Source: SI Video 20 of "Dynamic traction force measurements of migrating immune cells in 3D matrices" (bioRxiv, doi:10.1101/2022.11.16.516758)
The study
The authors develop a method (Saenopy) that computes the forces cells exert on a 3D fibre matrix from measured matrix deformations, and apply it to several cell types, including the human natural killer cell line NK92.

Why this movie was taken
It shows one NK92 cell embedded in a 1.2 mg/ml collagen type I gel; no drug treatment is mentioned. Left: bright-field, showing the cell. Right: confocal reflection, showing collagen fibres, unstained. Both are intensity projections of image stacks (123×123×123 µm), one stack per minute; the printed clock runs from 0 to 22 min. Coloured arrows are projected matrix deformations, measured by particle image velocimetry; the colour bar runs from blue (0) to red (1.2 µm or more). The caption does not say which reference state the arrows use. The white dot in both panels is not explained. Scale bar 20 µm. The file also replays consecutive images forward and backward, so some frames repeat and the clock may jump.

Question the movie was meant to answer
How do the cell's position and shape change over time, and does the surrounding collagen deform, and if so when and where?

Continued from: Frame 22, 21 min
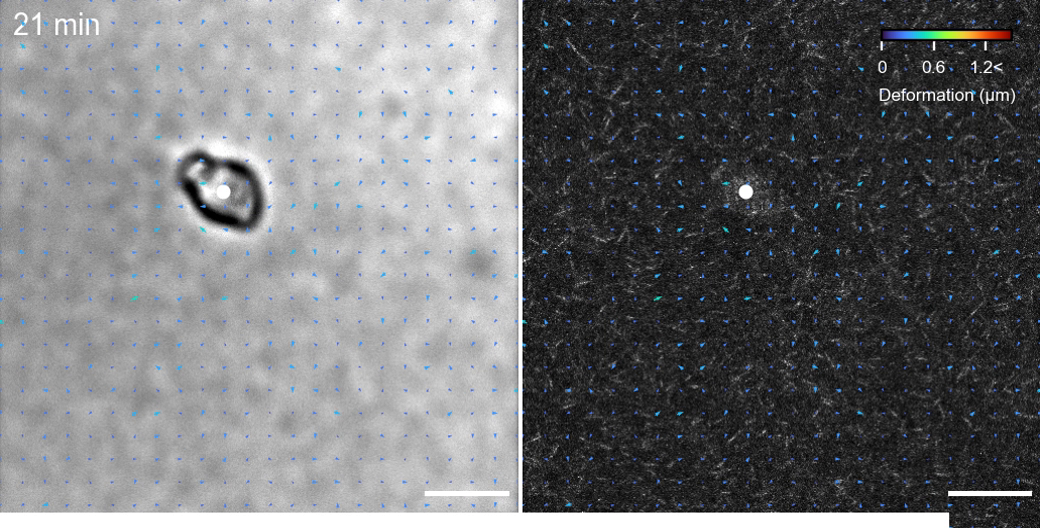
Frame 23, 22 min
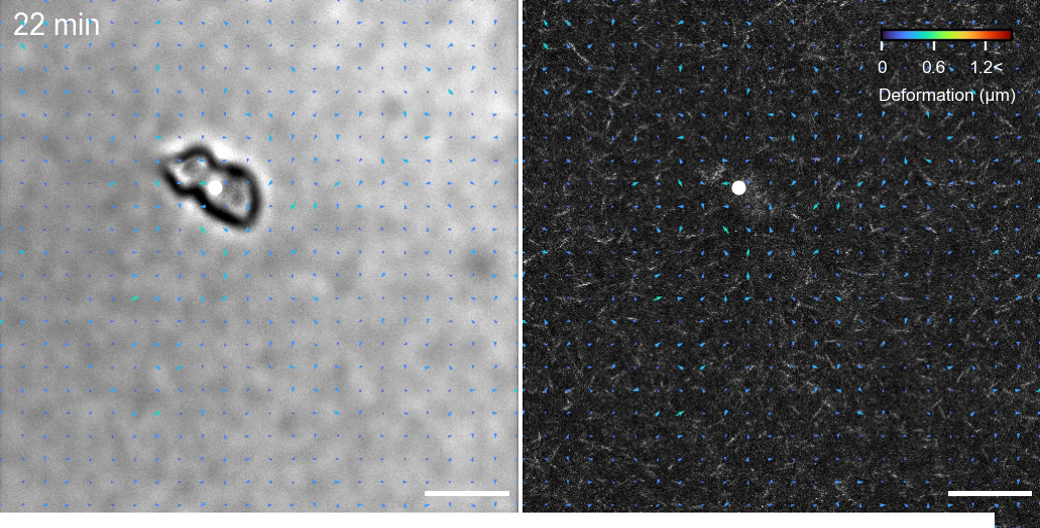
The NK92 cell pushes a substantial share of its volume back toward its old front, turning the small knob of 21 min into a true lobe. Within this minute the lobe's tip advances 3–4 µm and the lobe widens to roughly 10 µm. The remaining body narrows slightly and its far end follows by less than 1 µm. A waist now indents both flanks, as at 4–5 min. Cytoplasm is probably flowing through a collagen constriction under cortical tension, though a contractile ring could shape the waist too. So much transfer makes a small local bleb less likely.

A few arrows beside and below the rear body now reach about 0.5 µm, several pointing toward the cell, but similar arrows persist far away. The fibres do not bear out a new grip: over this minute those ahead of and behind the cell move only about 0.02 µm, less than the scatter, whereas at the start of the earlier pull, at 3 min, fibres ahead moved inward at every site followed. A comparable volume thus enters the lobe without measurable traction so far, though a pull starting after the recording would be missed. The burst at 4–5 min remains the only convincing strong pull.

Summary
This NK92 cell moves through collagen by pushing cytoplasm forward and drawing its rear after it, pulling strongly on the fibres only briefly. At 0 min it is polarised, with a broad body and a slim lobe that proves to be the uropod. At 3 min a protrusion opens at the front and fibres at both ends begin to move inward, by 0.1–0.2 µm. At 4–5 min the cell pulls collagen strongly from ahead and behind, while its bulk passes through a narrow waist and the uropod starts to retract. By 6 min the rear has been drawn up and the fibres have sprung most of the way back. From then on the cell loses persistence: it falls back, shifts volume to and fro, backs out into a compact oval by 15 min, stalls, and re-extends its old front at 21–22 min, all without a measurable pull.

Probably actomyosin contraction drives both the traction and the internal flow, and a collagen pore shapes the waist. The study reports that myosin and Rho-kinase inhibitors reduce such force bursts, which supports the first point, but neither myosin, nucleus nor pore is resolved here.

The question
The movie answers this well for cell motion and for when and where collagen deforms, less so for what ends the deformation. The cell's centre moves about 17 µm by 6 min, fastest (about 7 µm/min) at 4–5 min when the pull peaks. It gives back about 6 µm by 8 min, and after smaller swings lies another 4 µm back by 15 min, then regains about 3 µm by 22 min. Its shape goes from elongated (0 min) through knobbed and waisted (4–5 min) to wedge (8 min), oval (15 min) and two-lobed (22 min). Collagen moves inward along the cell's axis, by about 1 µm at 4 min and at least 1.2 µm at 5 min. Between 5 and 6 min the fibres themselves move back outward at both ends, completely behind the cell and to within about 0.2 µm ahead of it, and that remainder fades by 9 min. The deformation is thus mostly elastic and the arrows use a fixed reference. Arrows that grow again after 15 min have no matching fibre movement above about 0.1 µm and are probably measurement error. This is one cell.

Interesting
First, the strong pull coincides with bulk transfer through the waist, yet later transfers lack it. Traction may be reserved for a difficult step, such as first nuclear passage. I am moderately sure of the timing, but unsure of the cause. Test: label nucleus and myosin, vary pore size, and ask whether bursts under myosin or ROCK inhibition disappear specifically when the nucleus meets a narrow pore.

Second, a waist forms at roughly the same place at 4–5 min and 22 min, suggesting that the cell reuses a pore. My confidence is low, since a contractile ring or cell rotation could also produce it. Test: image membrane, actin and collagen together at high resolution, asking whether the waist stays fixed to the fibres, then cut those fibres by laser.

Third, the uropod retracts about 7 µm at 4–5 min while the fibres behind it are still drawn in, and both ends recoil in the next minute as it advances as far again. Its grip may slip under load and then fail, unloading the whole cell, much as rear adhesion failure triggers matrix recoil in fibroblasts (PMC6414652). I am confident of the recoil, and less sure that lost grip rather than relaxed contraction causes it. Test: label integrins and myosin, block integrins, and image every few seconds to see which end lets go first.

